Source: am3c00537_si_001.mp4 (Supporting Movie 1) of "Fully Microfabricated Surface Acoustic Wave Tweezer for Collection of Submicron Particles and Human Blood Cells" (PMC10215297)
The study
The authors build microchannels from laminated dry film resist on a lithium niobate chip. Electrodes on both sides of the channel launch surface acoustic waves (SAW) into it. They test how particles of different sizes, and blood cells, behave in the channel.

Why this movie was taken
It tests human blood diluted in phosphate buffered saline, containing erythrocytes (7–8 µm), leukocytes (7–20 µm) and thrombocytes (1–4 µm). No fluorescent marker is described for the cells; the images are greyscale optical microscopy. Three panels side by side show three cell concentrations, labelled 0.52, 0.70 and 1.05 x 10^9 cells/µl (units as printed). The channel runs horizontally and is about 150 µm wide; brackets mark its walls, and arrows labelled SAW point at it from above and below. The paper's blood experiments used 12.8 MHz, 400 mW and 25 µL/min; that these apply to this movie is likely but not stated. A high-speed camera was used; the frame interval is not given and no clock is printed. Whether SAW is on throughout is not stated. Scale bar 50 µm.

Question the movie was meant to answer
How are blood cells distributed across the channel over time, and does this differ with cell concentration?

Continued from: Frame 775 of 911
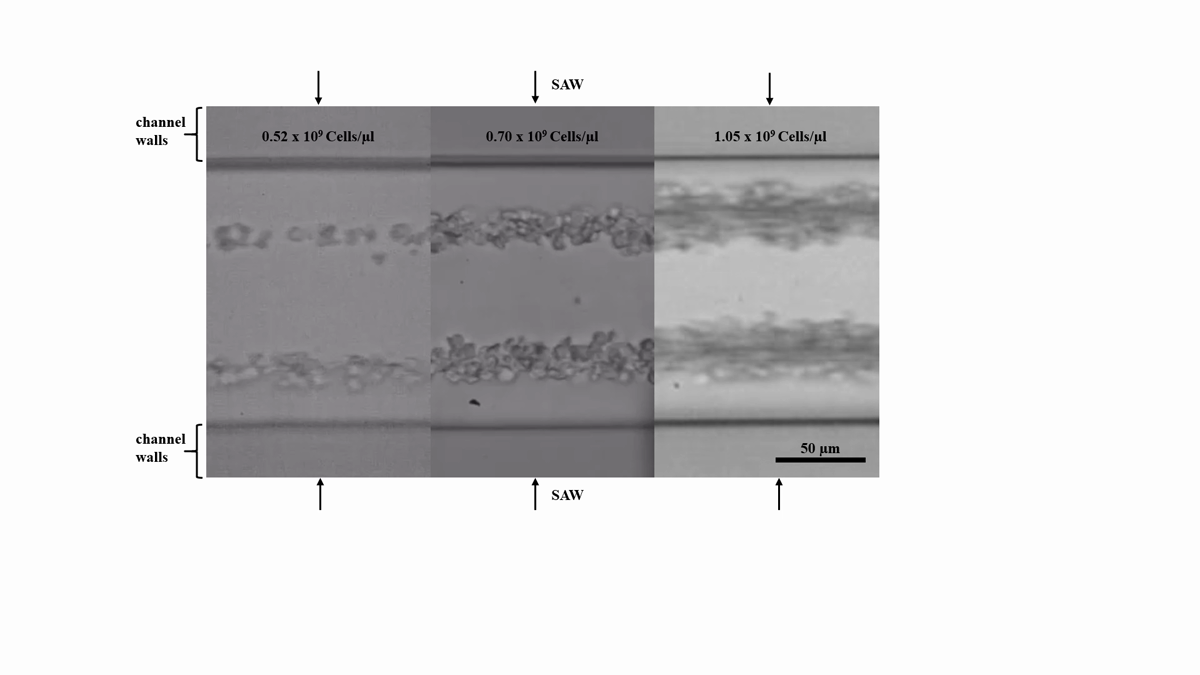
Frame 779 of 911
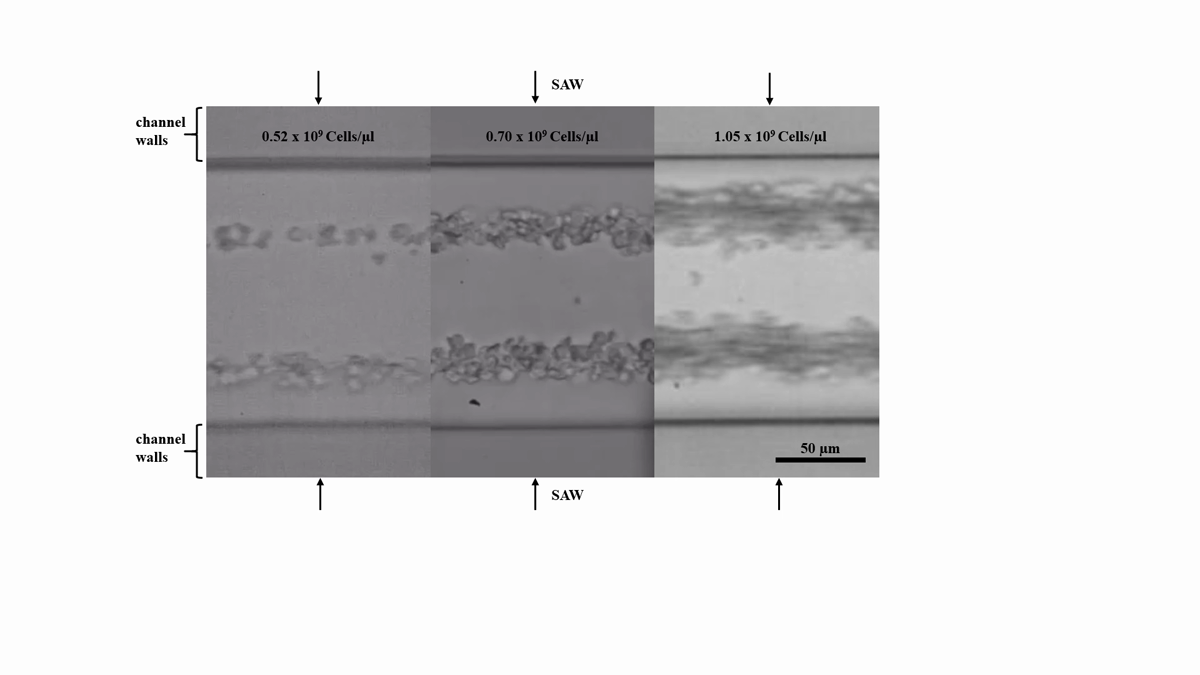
At the highest concentration, sound apparently still confines most cells, but another cell-sized object now travels in the otherwise almost empty centre. It is about 8–10 µm across and curved, lying roughly 17 µm from the upper stream and about 7 µm from the channel midline. It may be a tilted or deformed erythrocyte; a leukocyte is possible. If the streams mark neighbouring pressure nodes, a pressure antinode should lie midway between them, where the sideways force falls to zero and a cell would be focused slowly; the wider-than-simple field suspected earlier makes this uncertain. It is less smeared than the stream cells, although flow is normally fastest at mid-width, so it may ride near the floor or roof. One sighting cannot show whether it escaped a stream or was never captured.

Bright, round cells still line the upper stream's wall side but are much less evident along the lower one, so the mirrored order noted earlier is not constant. The other samples remain held.

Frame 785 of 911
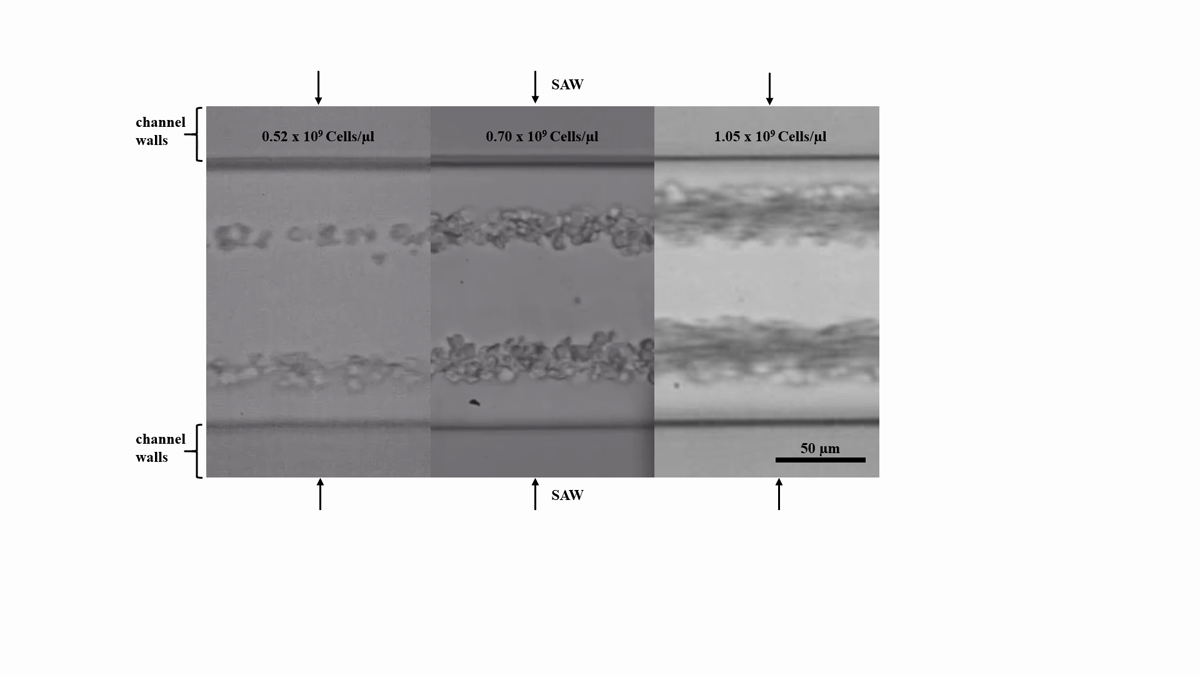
At the highest concentration, flow apparently carries the midline cell straight along the channel before sound can noticeably draw it to either stream. A curved object of the same size and shape next appears about 72 µm farther along, with less than 1 µm of sideways shift, and is then gone from view. It is very probably the same cell, because the step matches those of the earlier midline strays and points in the same direction as the wall-side rings. This straight path fits a weak sideways force near the middle of the channel, but one step is too short to rule out slow focusing, and without a known frame interval it gives no speed.

The centre is clear of cells again, apart from a stuck speck, so one stray did not herald a breakdown of confinement. Bright, round cells again line the wall side of both streams. Their scarcity along the lower stream was therefore a passing fluctuation, perhaps from uneven supply, within an order that otherwise persists. The other samples remain held.

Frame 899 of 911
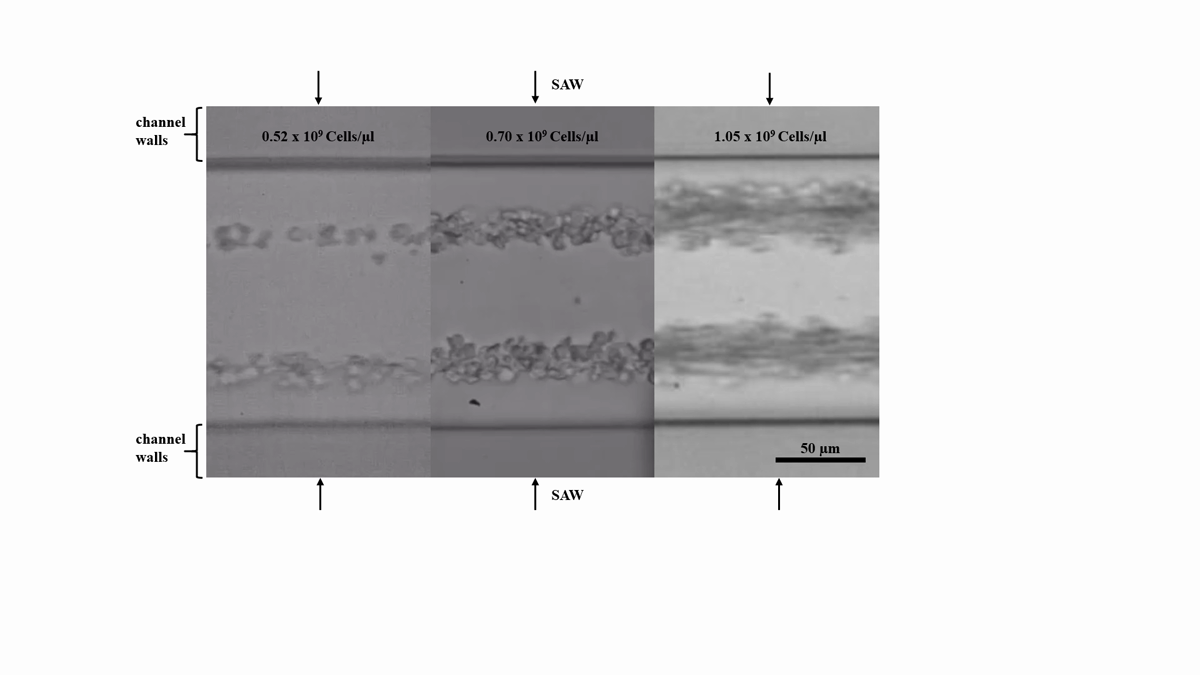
At the highest concentration, sound apparently keeps most cells in two streams until almost the end of the clip. New cells arrive at every sampled moment, yet each stream stays roughly 30–40 µm wide and about 35 µm of nearly clear fluid separates them. Strays remain brief: ringed cells, one at a time or as four in a row, ride slowly past beside the lower wall. Two longer, flatter objects pass between the lower stream and the midline, each advancing about 80 µm in one image with less than 1 µm of sideways shift. A blurred cell also passes on the central side of the upper stream. Bright cells along the lower stream's wall side are sparse at times, then return, so their supply keeps fluctuating.

Across all three samples, the stream centres lie about 70–75 µm apart, while stream width rises from about 20 to 27 to 40 µm. Doubling the concentration therefore broadens the streams without changing their spacing, as expected if the sound field sets the spacing and cell crowding sets the width. The pair as a whole is not fixed, however: relative to the walls, it lies about 8–9 µm nearer the upper wall at the highest concentration than at the lowest. A shifted sound field between runs could do this, as could slightly different alignment. Differences in flow or acoustic power between clips cannot be excluded, and the two held samples add nothing new.

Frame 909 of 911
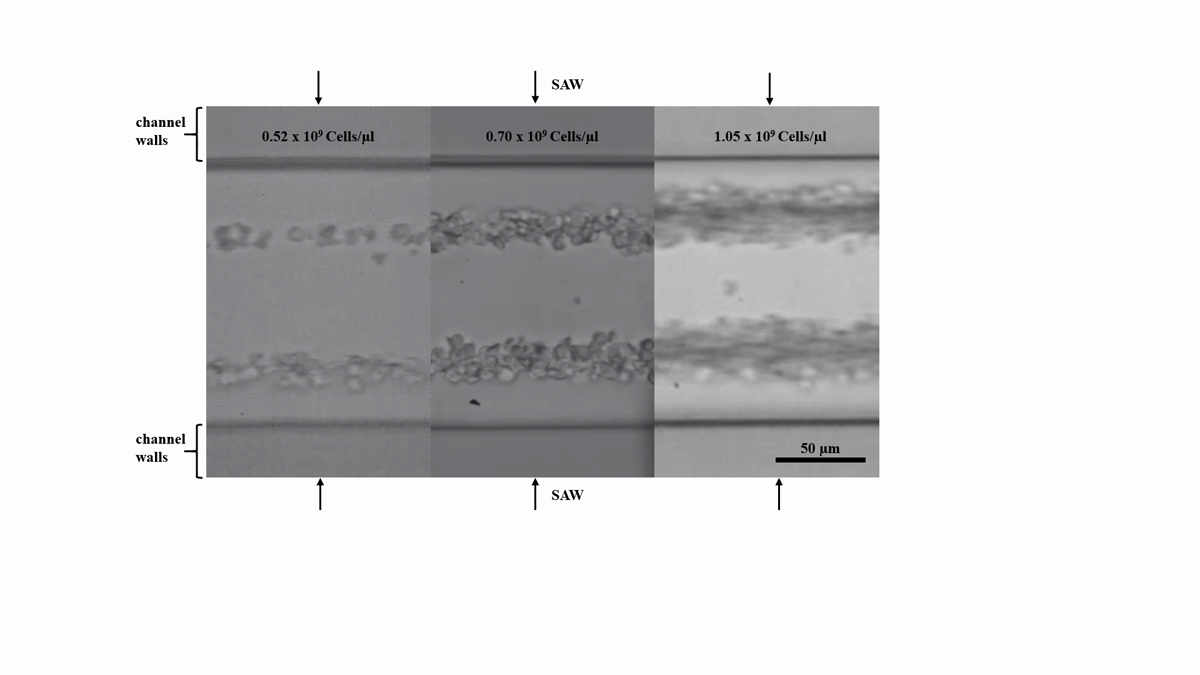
At the highest concentration, sound apparently keeps most cells in two crowded streams to the end, yet another cell-sized object now crosses the nearly clear centre. It is about 9 µm across, mottled, and practically on the midline, more than 15 µm from either stream. It was absent in the image before and lies less than one step's travel from the upstream edge of the view, so flow most likely carried it in rather than a stream shedding it on view. It joins several earlier midline strays, none seen to be captured, which fits weak sideways focusing there but does not prove an antinode. It may be an erythrocyte; a leukocyte or small thrombocyte clump is possible, though a large leukocyte would normally be driven more strongly.

One blurred cell also lies just central to the upper stream, and a pale one just outside the lower stream's wall side, where bright, round cells are again plentiful. Free strays appeared in the centre in roughly one in seven of this clip's images, usually one cell at a time against the many cells of the streams. Leakage is therefore small but recurrent, and crowding has broadened the streams without breaking confinement. The other samples remain held.

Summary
Human blood cells, probably mostly erythrocytes, flow along a channel in two lanes, near one quarter and three quarters of its width. In a standing acoustic wave, cells denser and stiffer than saline normally collect at pressure nodes while flow carries them onward. The lanes' stability fits this, but they exist from frame 1, so focusing itself is never seen, and no SAW-off comparison is shown. Their spacing is also about half that of simple surface-wave nodes at 12.8 MHz (wavelength about 310 µm, scaled from [PMC13028610]), if that frequency applies, so the field is probably more complex.

The clips play in turn, with the others held still. At the lowest concentration (frames 1–301), cells stream past in lanes about 20 µm wide. At the middle (309–605), lanes are packed about 27 µm wide; a gap near frame 573 is carried away with the cells. At the highest (609–909), streams span 30–40 µm. Slow ringed cells pass along the lower wall, and single cells travel near the midline (frames 675–685, 779–781 and 909), but neither stream disperses. Frame numbers give order, not real time.

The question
The movie answers this partly. At all three concentrations, cells occupy two lanes about 70–75 µm apart, leaving the centre and wall margins nearly clear (frames 1, 343, 613 and 909). Higher concentration widens the lanes without changing their spacing, probably because cells exclude one another from filled sites. The pair lies about 8–9 µm nearer one wall at the highest concentration than at the lowest, so its place in the channel is not strictly fixed. Over each clip, individual cells and gaps move on while lane position and width persist; strays in the centre appear in about one in seven images at the highest concentration.

Three single clips cannot isolate concentration from differences in flow, acoustic power or focus. The movie does not show how quickly lanes form, that SAW is required, or whether leukocytes and thrombocytes focus differently.

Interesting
1. At the middle concentration, brighter wall-side cells advance about 43 µm per image and darker central-side cells only 30–36 µm (frames 309–605). Flow is normally faster toward mid-width, so the central-side cells probably ride nearer the floor or roof. I am fairly sure of the speeds and moderately sure of the cause. At the highest concentration the outermost bright cells are slow instead (about 50–65 µm, against 67–82 µm for centre strays), as wall drag would predict. Focus scans or confocal imaging of labelled erythrocytes, with SAW on and off, would test the heights.

2. At least five cell-sized objects in the centre at the highest concentration advance 67–82 µm in one image with under 1 µm of sideways shift (frames 675–685, 779–781, 879–881 and 891–893). They may sit where the sideways force is weak, or simply pass too quickly to show focusing. Tracking along a longer channel at known frame rate and several powers, with leukocytes labelled, would show their identity and drift.

3. Specks about 2.5–4 µm across travel straight between the lanes at 16–31 µm per image throughout the middle clip (for example frames 313–331 and 597–605), so they are carried by flow and could be weakly focused thrombocytes. Confidence in that identity is low, because debris looks similar. CD41 labelling and platelet-depleted blood would test this and whether SAW could separate platelets.

